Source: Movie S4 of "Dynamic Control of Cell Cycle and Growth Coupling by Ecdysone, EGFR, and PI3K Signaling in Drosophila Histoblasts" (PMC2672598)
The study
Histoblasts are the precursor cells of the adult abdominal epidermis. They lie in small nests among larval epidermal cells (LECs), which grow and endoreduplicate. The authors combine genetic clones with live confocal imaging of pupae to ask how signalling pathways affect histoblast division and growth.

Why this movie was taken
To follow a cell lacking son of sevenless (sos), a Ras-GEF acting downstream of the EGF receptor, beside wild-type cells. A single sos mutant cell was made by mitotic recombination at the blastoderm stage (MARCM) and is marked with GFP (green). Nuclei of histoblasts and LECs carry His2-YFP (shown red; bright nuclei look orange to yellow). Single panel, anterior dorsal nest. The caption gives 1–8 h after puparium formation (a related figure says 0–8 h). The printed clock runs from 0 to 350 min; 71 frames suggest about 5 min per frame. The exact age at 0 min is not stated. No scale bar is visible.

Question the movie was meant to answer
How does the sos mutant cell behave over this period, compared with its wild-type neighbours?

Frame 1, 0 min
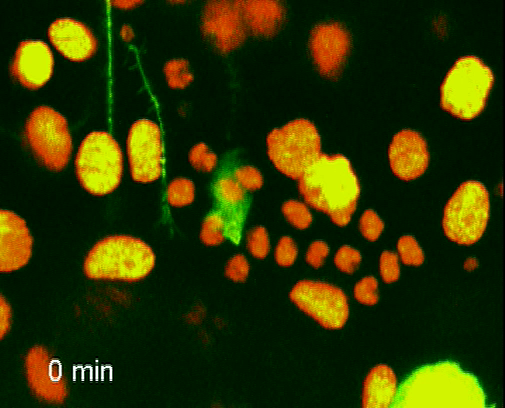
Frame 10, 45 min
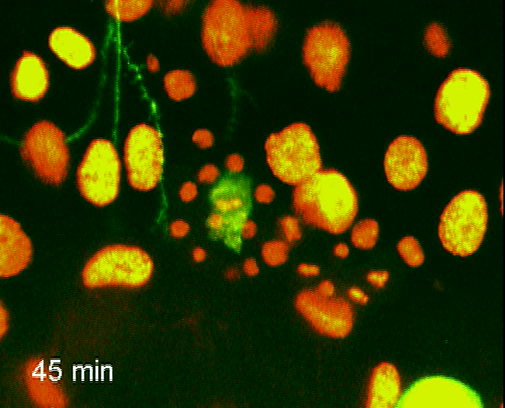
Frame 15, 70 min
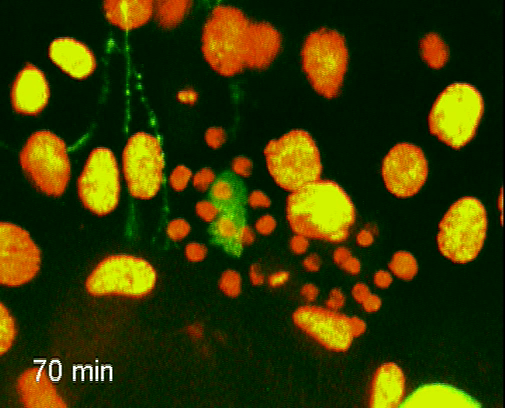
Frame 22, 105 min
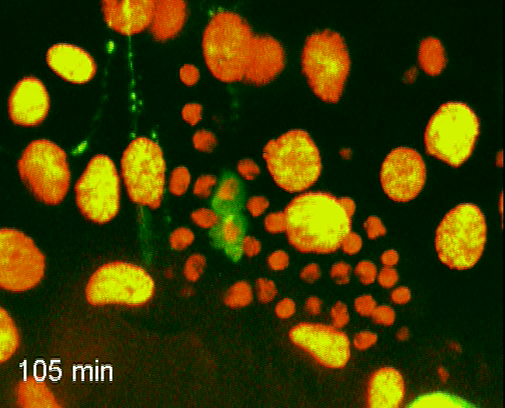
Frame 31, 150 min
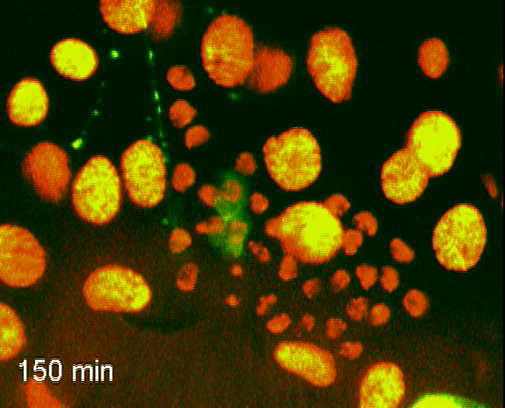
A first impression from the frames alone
Two populations of large nuclei move independently: the saturated nuclei may not be LECs but a second tissue sliding past the epidermis. Seen: two widely separated saturated nuclei make similar excursions. Both drift the same way by roughly a nuclear diameter from 0 to about 160 min, while adjacent textured nuclei move less than half a diameter. Both then reverse at about 190-250 min, by different amounts, while the textured nuclei nearly hold still. At about 320-350 min the textured nuclei and the clone are displaced by up to about a nuclear diameter, but the adjacent saturated nuclei barely follow along that axis. The round nucleus thus meets, parts from and meets again the saturated one, and the nucleus overlying the nest ends over the clone largely because the epidermis shifts past it. The saturated nuclei also overlap histoblast nuclei in projection and look smeared at 190-220 min. Inference: they lie in another layer, possibly larval muscle, fat body or oenocytes. The notes call them LECs with individually migrating nuclei. If they are a separate tissue, that reading is wrong, and the movie records shear between epidermis and an underlying tissue within hours of pupariation.

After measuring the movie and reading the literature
Some large nuclei slide past the pupal skin
In one movie of early fly metamorphosis, two big nuclei that look like skin-cell nuclei move out and back together while nine neighbouring skin-type nuclei largely do not, so they may belong to a tissue beneath the skin.

Depth, cell outlines and tissue markers, the tests that would decide this, are not available in the movie. What follows is motion that was seen, then an inferred layer and an untested tissue.

The movie was made to watch one sos mutant histoblast divide. Many large nuclei surround the nest, and the paper's legend names only histoblasts and larval epidermal cells. The first reader suspected that the saturated ones are a second tissue.

Two such nuclei are trackable from the start, and 2 of 2 go out and back together: 47 and 57 px down by 160 min, then 30 and 47 px up at 190-250 min. None of nine textured reference nuclei does so by a comparable amount. In the last 50 min, the reference nuclei move up by 45 px on average, while 4 of 4 bright nuclei stay within 13 px on that axis, though they move sideways with the rest. Five of five histoblast patches also move up, only one of them well matched. S1 and S2 overlap textured nuclei by less than a diameter and smear while neighbours stay sharp. Their motion correlates at about 0.87 to 280 min; the best textured pair reaches 0.65.

Several measurements count against a clean two-layer reading. Two other saturated nuclei do not return. A textured nucleus outside the reference set, T11, shares the early drift (+60), and T2 partly does. Three textured nuclei shift weakly with S1 and S2 during the return, and the T8-T9 correlation over the full movie equals that of S1-S2. In movie S1, sharp nuclei also move by unequal amounts. So the class is S1 and S2, probably S3 and S4, not saturated nuclei in general.

A sub-epidermal layer remains the best explanation, at about 70%. Muscle is a guess: three nuclei keep an oblique row, but a textured pair keeps its angle better, and the row's spacing shrinks. Fat body fits nearly as well, and individually moving epidermal nuclei are not excluded.

Of five other movies opened, one (S7) gives a tentative repeat. The paper does not report the motion in the passages and figures read; Figure S2A, the figure for this experiment, shows S1 without comment. The nearest paper opened, PMC9856751, already shows neuron cell bodies and epidermis moving out of step from early prepupal stages. What remains new is small: large, epidermal-looking nuclei making an excursion and return, in one movie. The practical lesson is to check depth before naming such nuclei.

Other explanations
1. Larval fat body (about 25%). For: large nuclei and changing spacing. Against: the oblique row, weakly. Not separable here.
2. Oenocytes or other sub-epidermal cells (about 10%). For: large nuclei. Against: widely spaced. Untested.
3. LECs whose nuclei or cells move individually, or a basal nucleus in a LEC (about 25%). For: partial sharing with T8, T9 and T13; early drift shared by T11, T2 and T7; sharp nuclei in movie S1 differ by up to 89 px. Against: S1-S2 synchrony and overlap in projection.
4. Drift, focus, saturation or tracking (under 5%). Rigid drift moves all nuclei alike, whereas S and T differ in the same frames; forward and backward tracks agree; the motion is visible by eye. Focus was not measured.

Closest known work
Nearest: PMC9856751 (opened). Between 0 and 8.3 h APF, dendrites move with the epidermis while c4da neuron cell bodies move asynchronously; the distance begins to change early and more strongly after about 5 h. Same: relative motion of epidermis and another structure at this age, including an early start. Left as new: large nuclei resembling LEC nuclei, with an out-and-back excursion, in 2 nuclei of one movie.
PMC8331185 (opened): random muscle activity from about 3 h before pupal ecdysis; a possible but untested driver, probably too late for most of this movie.
PMC4855724, PMC6030163, PMC3521216 (opened): oblique muscles and their nuclei in prepupae; no epidermal slip in the passages read.
Leads from search openings only, not opened: PMC5504860 (nuclear migration in muscle), PMC3314956 (LEC migration), PMC6113741 and PMC12148041 (motile fat body cells).

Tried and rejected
Brightness as a class marker: fails for T1 and T2. Early drift as specific to S: fails for T11 and T2. Steady row angle as strong evidence for muscle: T4-T10 is steadier. S1-S2 as a rigid pair: spacing falls by a third. First forward tracking swapped S1 and T8 late; replaced by backward tracking. Clone centroid jumped to S1 after about 190 min; discarded, so the claim about the clone itself is not measured. S4 before frame 55: poor match, unused. Affine-corrected late residuals: unstable (T13 residual +40), though S residuals have the same sign (S1 +37, S2 +72); raw displacements used. Correction to my first draft: the S7 shift is -16 px, not -20, and an early start is not new, since PMC9856751 reports it.

